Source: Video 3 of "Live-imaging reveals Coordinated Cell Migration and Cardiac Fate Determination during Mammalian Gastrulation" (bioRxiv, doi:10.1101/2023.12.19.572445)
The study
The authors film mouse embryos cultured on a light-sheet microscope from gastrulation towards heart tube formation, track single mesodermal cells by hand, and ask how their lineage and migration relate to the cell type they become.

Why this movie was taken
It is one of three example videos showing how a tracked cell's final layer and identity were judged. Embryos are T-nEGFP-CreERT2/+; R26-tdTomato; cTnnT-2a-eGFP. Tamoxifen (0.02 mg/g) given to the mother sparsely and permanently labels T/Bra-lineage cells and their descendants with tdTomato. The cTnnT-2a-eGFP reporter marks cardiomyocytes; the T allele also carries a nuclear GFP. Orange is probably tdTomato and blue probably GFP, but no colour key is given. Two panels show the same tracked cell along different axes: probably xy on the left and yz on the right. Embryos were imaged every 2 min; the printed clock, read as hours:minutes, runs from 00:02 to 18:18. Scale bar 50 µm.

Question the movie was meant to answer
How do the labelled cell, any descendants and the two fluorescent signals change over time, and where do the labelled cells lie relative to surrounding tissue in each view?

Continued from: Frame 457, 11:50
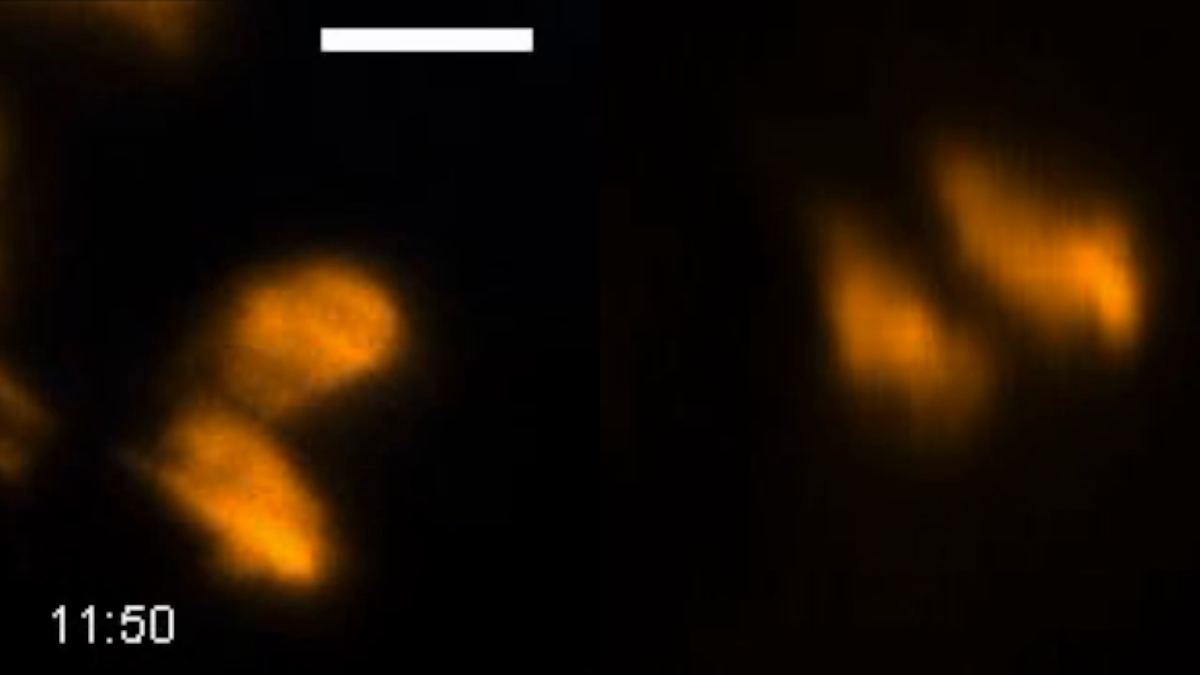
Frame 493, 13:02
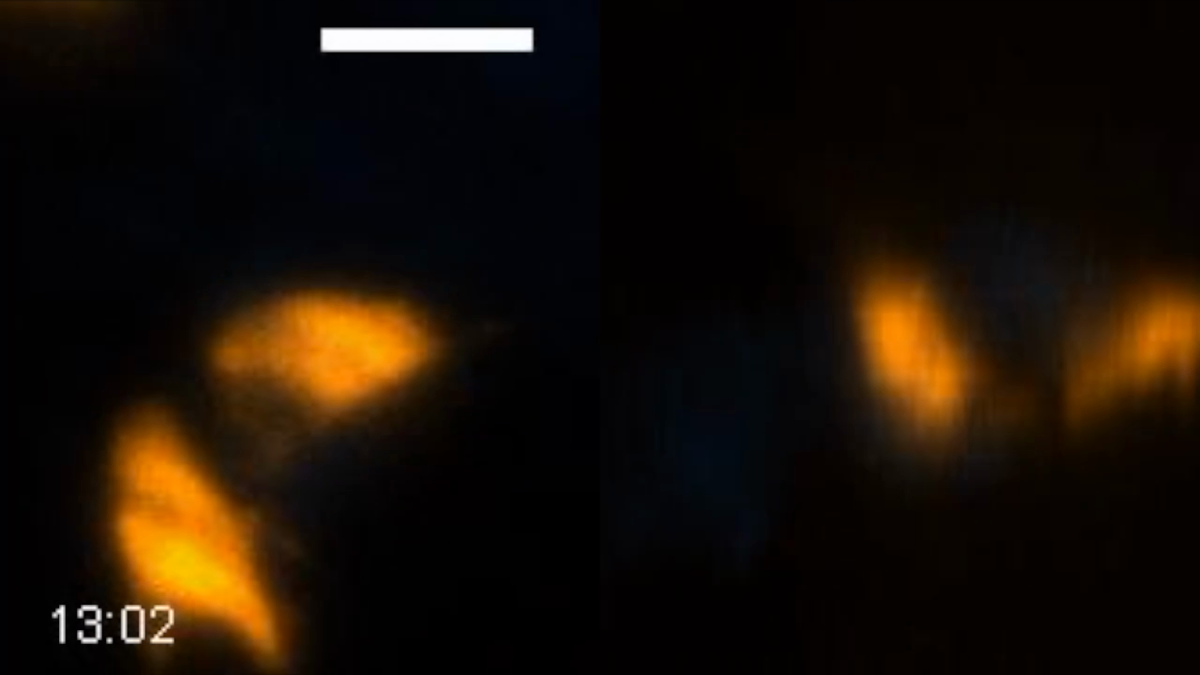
Tissue around the sister cells is probably starting cardiomyocyte differentiation, giving the first hint of GFP. Diffuse signal appears in the depth view from about 12:14, and by 13:02 lies faintly both between the sisters and beyond the tracked daughter. A cTnnT-2a-eGFP source fits this late onset better than nuclear T-GFP, since no discrete nuclei show, but autofluorescence or display scaling remains possible. Neither sister clearly carries GFP, although bright tdTomato could hide a weak signal.

The sisters keep remodelling. The tracked daughter bends into a crescent by 12:26, then becomes a spindle with its sharp tip pointing away from the sister. Thin processes cross the gap at 12:50, including a strand near one end of the cells in depth, and mostly fade by 13:02, so contact is probably transient.

The sisters lose their depth offset and parallel tilt, ending in a V around weak GFP. They may be fitting around a curved, differentiating layer, but its boundary is too faint to assign theirs.

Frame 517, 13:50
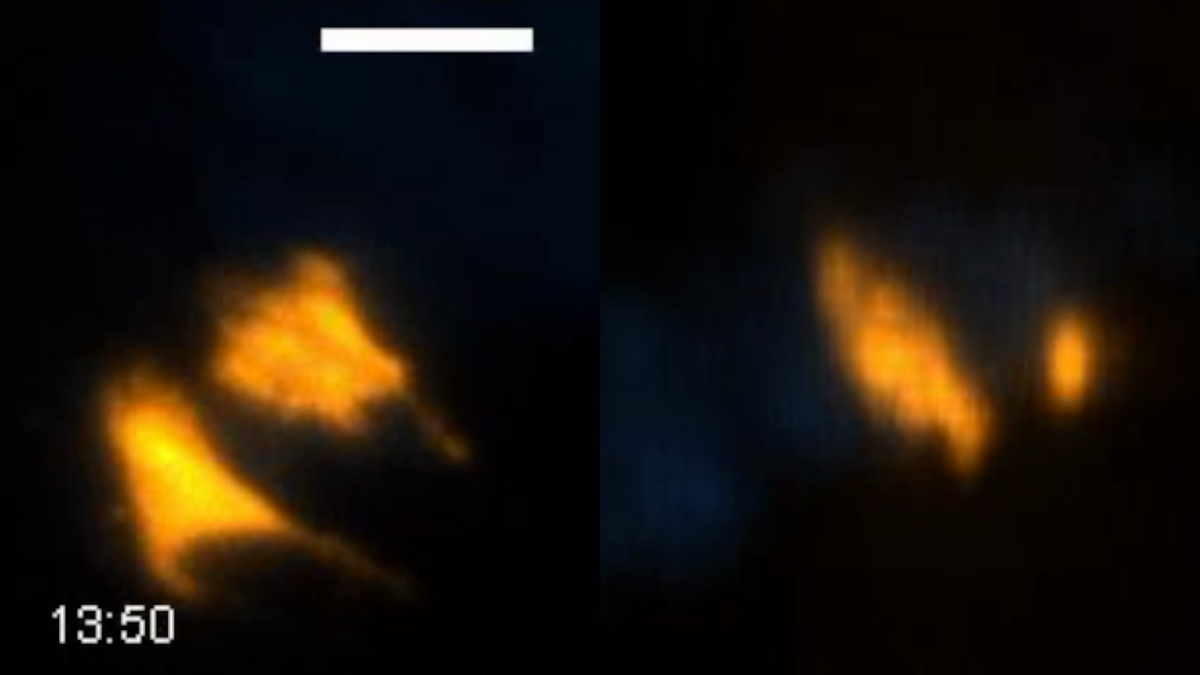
The sisters are moving from broad, transient contact-seeking to polarised protrusion in a shared direction. The tracked daughter extends a dim lobe toward its sister by 13:18, withdraws most of it, then sends a process the other way, which is thick by 13:42 and thin and beaded at 13:50. The sister draws out a roughly parallel, curving process, reaching about 85 µm overall. Their concave edges suggest actomyosin tension between adhesion points, though unseen neighbours could shape them too. The shared direction might reflect a common cue or matrix, or alignment imposed by the tissue.

The tracked daughter also lengthens through depth, from about 50 to 70 µm, while only a narrow part of its sister remains in that section.

GFP becomes broader and steadier, forming a weak, nuclei-free band that strengthens the case for cTnnT reporter onset nearby. The tracked daughter now lies obliquely along or across this band, one end projecting into dark space. Neither sister shows clear GFP of its own, so proximity does not yet make either a cardiomyocyte.

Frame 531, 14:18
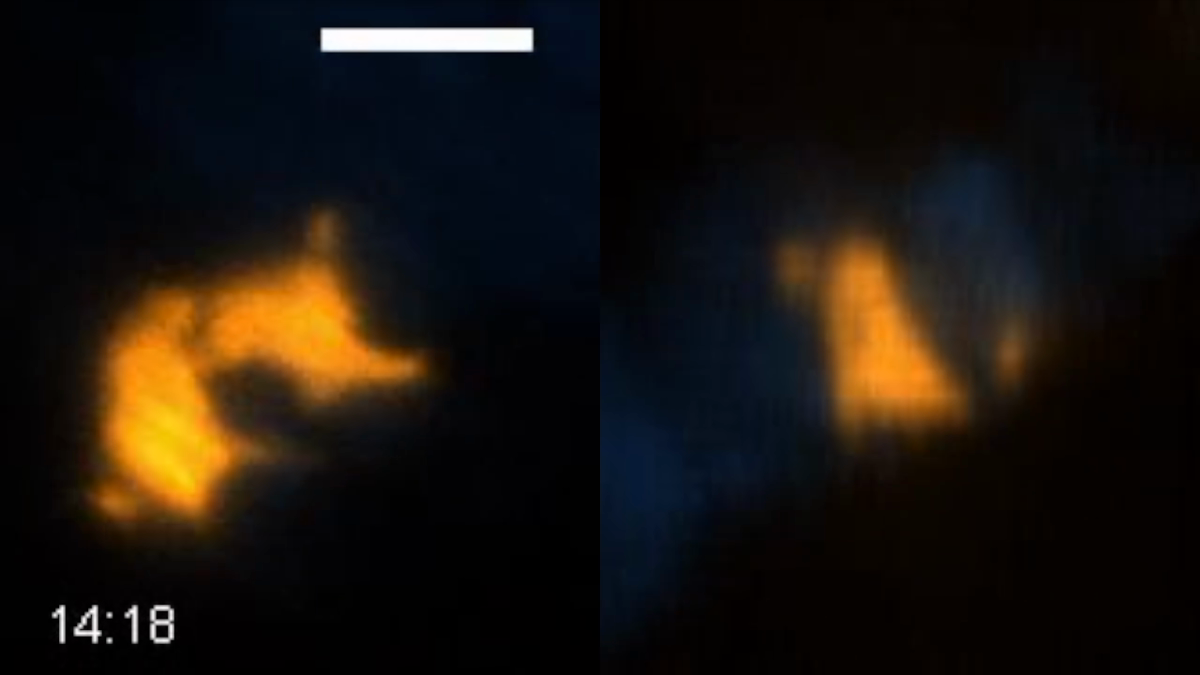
The sisters end their shared outward probing and turn back toward each other. The sister's long process persists to 13:54, frays into thin beaded strands by 13:58, and is a short, faint spike by 14:18. The tracked daughter's matching process shortens too. Its tip probably lost adhesion, letting actomyosin pull it in. The sister's depth-section spot fades in step, so much of it was probably this process. Meanwhile the tracked daughter extends a lobe to the sister's upper end, leaving a barely visible gap, so contact is likely, though overlap is possible. It also puts out a small knob on its opposite side, seen in both views.

Through depth, the tracked daughter shortens from about 70 to 50 µm and becomes a wedge whose broad base lies near the dark edge of the GFP band, as if spreading along a boundary.

Neighbouring GFP gathers into a clearer, rounded patch, fitting strengthening cTnnT expression. Neither sister visibly carries it, so their fate stays open.

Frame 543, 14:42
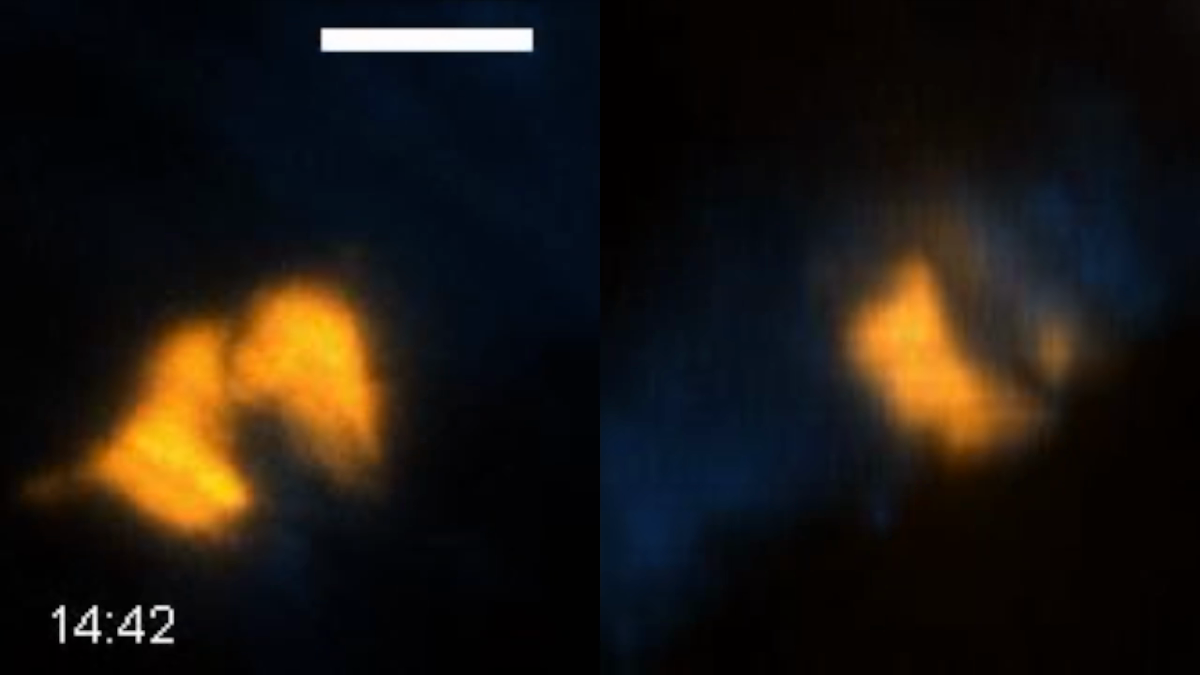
The sisters hold their close apposition while retracting old processes and redirecting new ones, so they behave more like neighbours settling in place than cells migrating together. A thin dark cleft persists between their near ends throughout, favouring two abutting cells over overlap; adhesion is likely but unproven. The sister loses its inner spike by about 14:30, then from 14:34 extends a thin process away from its partner and broadens at that base. The tracked daughter withdraws its knob and its long outward process by 14:34, then swings a broader tip round within eight minutes, making the pair an arch.

Through depth, the tracked daughter narrows by 14:30, then re-spreads its base along the dark edge of the GFP band, supporting boundary-guided spreading.

The GFP patch loses its rounded outline, probably through tissue or section movement, but GFP in the surrounding band keeps climbing, by roughly a tenth over these 20 minutes. Neighbouring cells are thus probably still raising cTnnT expression. Neither sister shows clear GFP. The shifting oblique bands are probably scan or motion artefacts, not sarcomeres.

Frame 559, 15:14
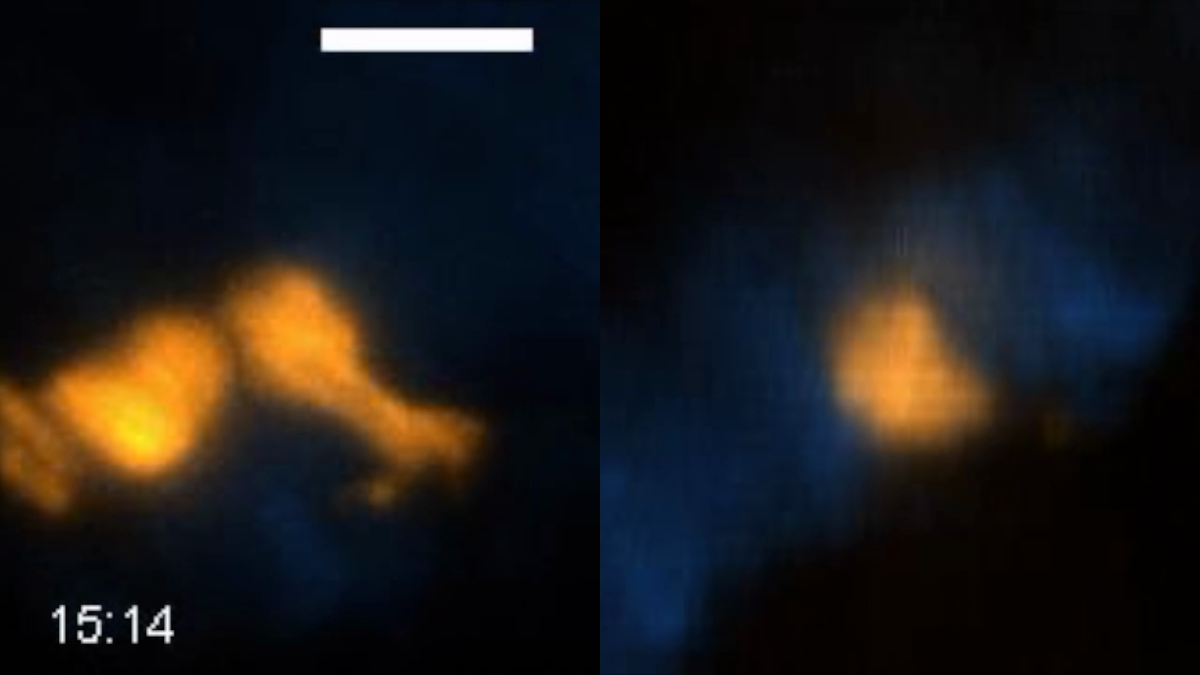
The sisters stay in contact at one end while each anchors outward in the opposite direction, so they look more like neighbours spreading about a shared junction than a pair dispersing. The tracked daughter turns its broad tip into a thin spike by 14:54, then builds a long process whose end splays into a forked foot by 15:10–15:14, giving a length of roughly 75 µm. That sequence fits filopodium-like probing followed by adhesion and spreading. Its depth profile meanwhile shortens from about 50 to 40 µm.

The sister's outward process gains a swelling at 14:54 and widens into a broad foot by 15:02–15:06. By 15:14 this is a body beside the newly rounded sister, with a faint boundary between them. Because it grew continuously out of the sister's own process, it is probably a large protrusion, and an arriving labelled cell is less likely. The rounding may be mitotic or simple retraction.

GFP flanks the tracked daughter more distinctly, probably from nearby differentiating cells. The daughter still sits at that band's dark edge without clear GFP. A dim tdTomato lobe crossing the band fades after 15:02, suggesting a transient, sheet-like process or out-of-focus signal.

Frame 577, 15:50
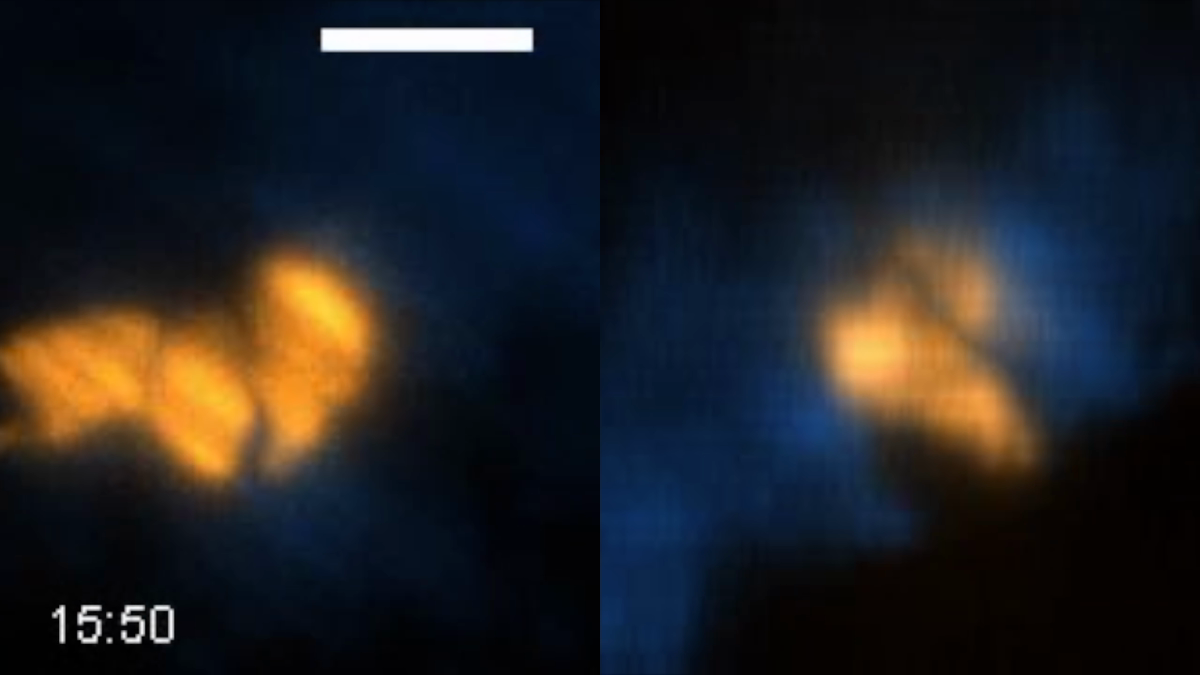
The sister divides. It draws in its flanking body by 15:26, which shows that body was its own protrusion. It becomes a smooth sphere about 40 µm across by 15:30–15:34, then appears as two smaller bodies at 15:38, so cytokinesis takes only minutes. The new daughters stay pressed together; by 15:50 the far one is broadening and spreading outward. About 6 h 50 min separates this from the sister's own birth at 08:46–08:50, close to its parent's cycle of about 7 h 10 min.

The tracked daughter withdraws its forked foot by 15:34, so that anchorage was temporary, and becomes a column beside the pair. From 15:38, as the sister splits, a dark cleft appears in depth, sharp by 15:50, separating a small body from a longer, oblique one. The tracked daughter never clearly rounds, so this is probably a granddaughter overlapping the section or a folded lobe rather than its own division.

The labelled group now sits between GFP-positive regions, with one end reaching the dark edge, yet none clearly carries GFP: proliferation continues without visible cardiomyocyte differentiation in this lineage.

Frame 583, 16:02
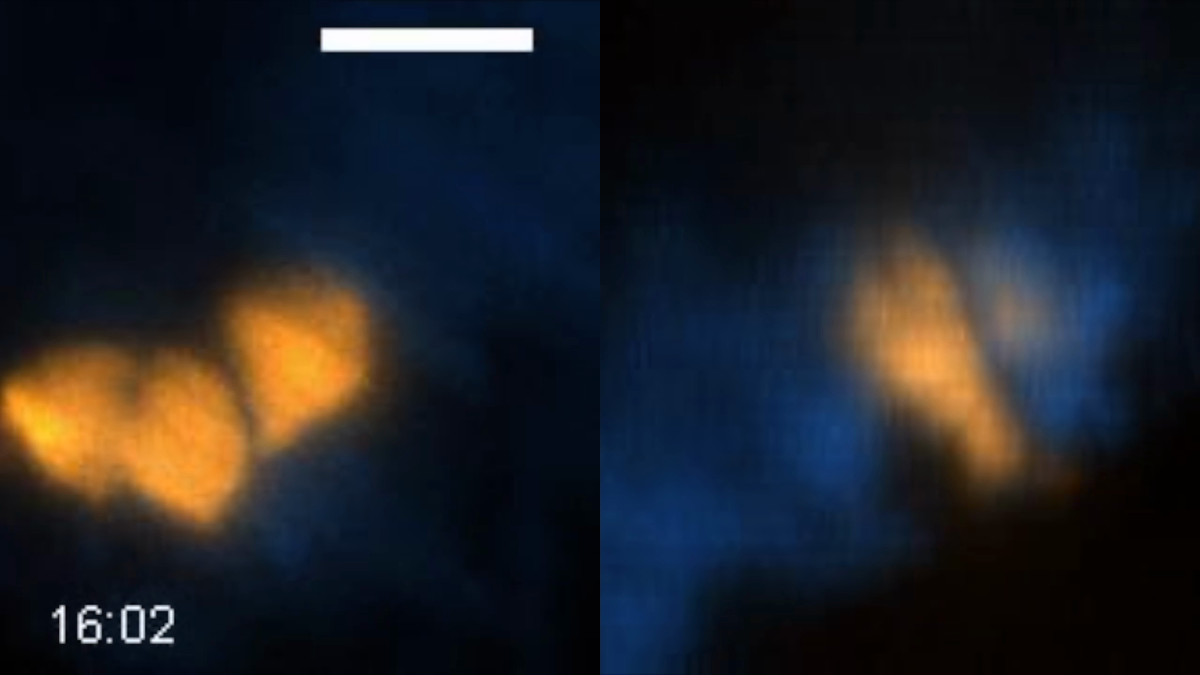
The sister's two daughters settle against each other after mitosis, while the tracked daughter draws in its column. The boundary between the granddaughters becomes indistinct by 16:02, leaving mainly a notch, so they have probably broadened their contact or partly overlapped; fusion is not shown. A dark line sets off a bright piece of the far granddaughter at 15:54, but this merges into a tapered end, favouring a folded protrusion over another cell. The tracked daughter shortens from about 55 to 45 µm in plane and becomes a wedge by 16:02. A narrow cleft still separates it from the nearer granddaughter, so they abut without merging.

Through depth, the larger body loses its bright side lobe and becomes a smooth oblique column. The smaller body across the cleft dims from 15:58, probably as it leaves the section. That fits an overlapping granddaughter or lobe and weakens the case that the tracked daughter divided. Its pale remnant lies within the GFP region, but blur and overlap could mix the signals, so cardiomyocyte differentiation in this lineage remains unproven.

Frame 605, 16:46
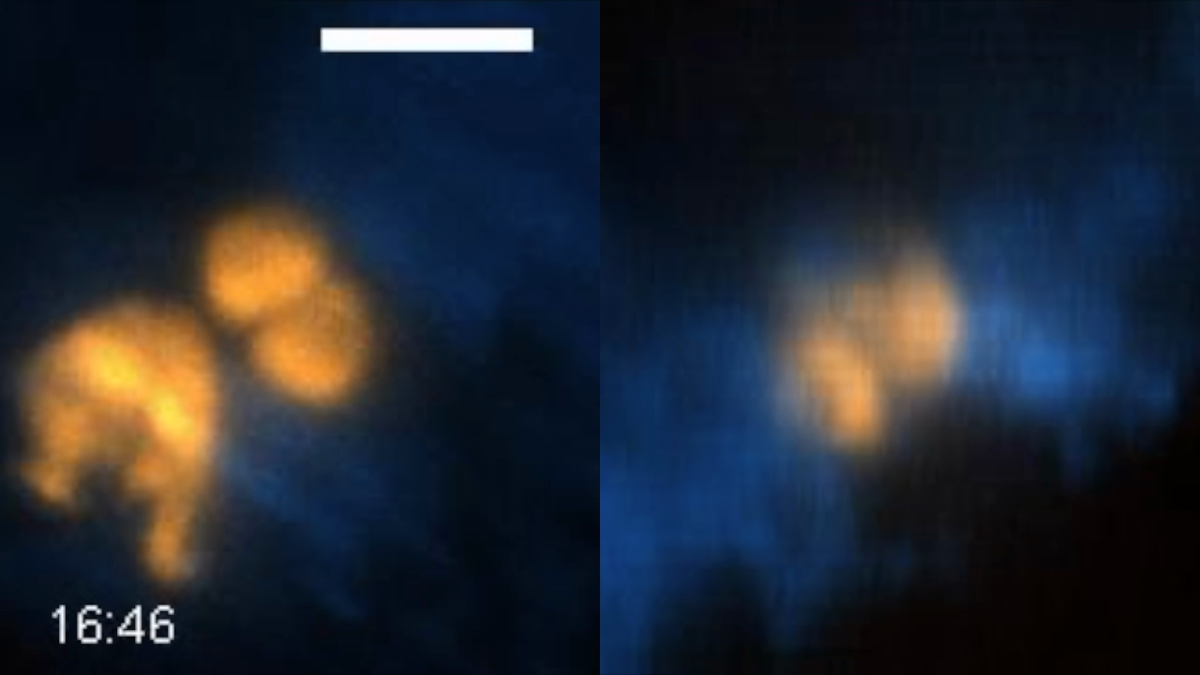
The tracked daughter now divides, so the cell born at 08:46–08:50 and its sister have four daughters in view. It withdraws its wedge-shaped tip by 16:10 and is nearly spherical, about 35 µm across, from 16:30 to 16:42. Through depth, its tail reaches past the dark edge of the GFP band and ends in a small bulb at 16:14 to 16:22, then retracts by 16:30, fitting mitotic rounding with loss of that attachment. By 16:46 two bodies, each about 28 µm wide, lie pressed together with a cleft in both views, so cytokinesis fell within four minutes. This comes roughly 1 h 10 min after its sister's division and nearly 8 h after their own birth, so the sisters' cycles are similar but not synchronous.

The sister's two daughters remain in close contact and extend paired, beaded processes in a common direction, away from the new division, probably resuming motility, though which process belongs to which cell is unclear.

Most GFP still lies around the group. However, weak GFP follows the tail's bulb into the dark space at 16:14 to 16:22, where there is little neighbouring GFP to overlap it. This is the first hint that the tracked daughter itself carries the cTnnT reporter, although it is near the detection limit.

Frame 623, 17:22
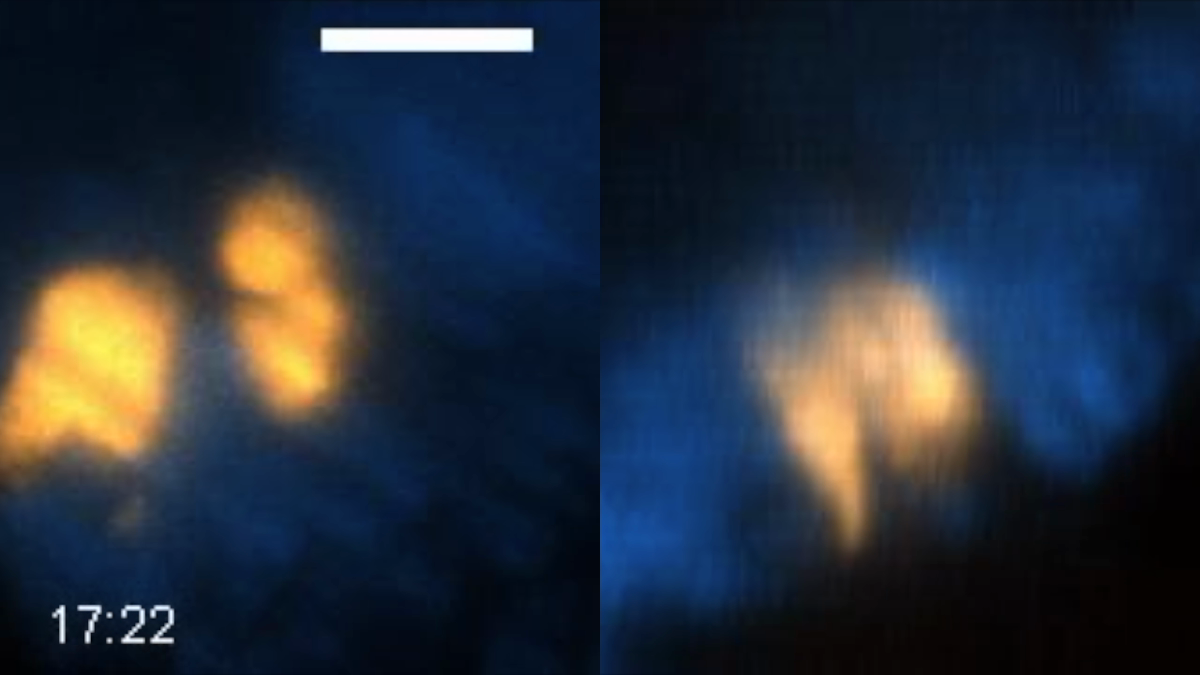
The tracked daughter's two new cells leave mitotic rounding and re-spread through tissue depth while staying in contact. Each tapers in turn in the depth view: one sends a tail toward the dark edge of the GFP band at 17:02 and shortens it again. The other narrows from 17:10 into a spike, nearly 60 µm long overall, that reaches that edge by 17:22. One daughter has thus probably regained the boundary contact its mother gave up to divide, by actin-driven protrusion and new adhesion. Extra clefts briefly give the pair three lobes, but so soon after division these are probably folds, not another cell.

The sister's daughters reverse their paired outreach. One process thins to a terminal swelling by 17:10 and leaves only faint remnants, as a failed adhesion would, and the pair packs into a compact mass. A gap of about 12 µm now separates the two pairs.

GFP flanks the re-spreading cells, but it now also traces the spike: along its outer part GFP is about one and a half times that of the tissue just beside it, in a narrow peak matching tdTomato. The sister's processes show no such peak in plane. One new cell therefore probably carries weak reporter of its own, the sign expected of an early cardiomyocyte, although the signal is too faint to be certain.

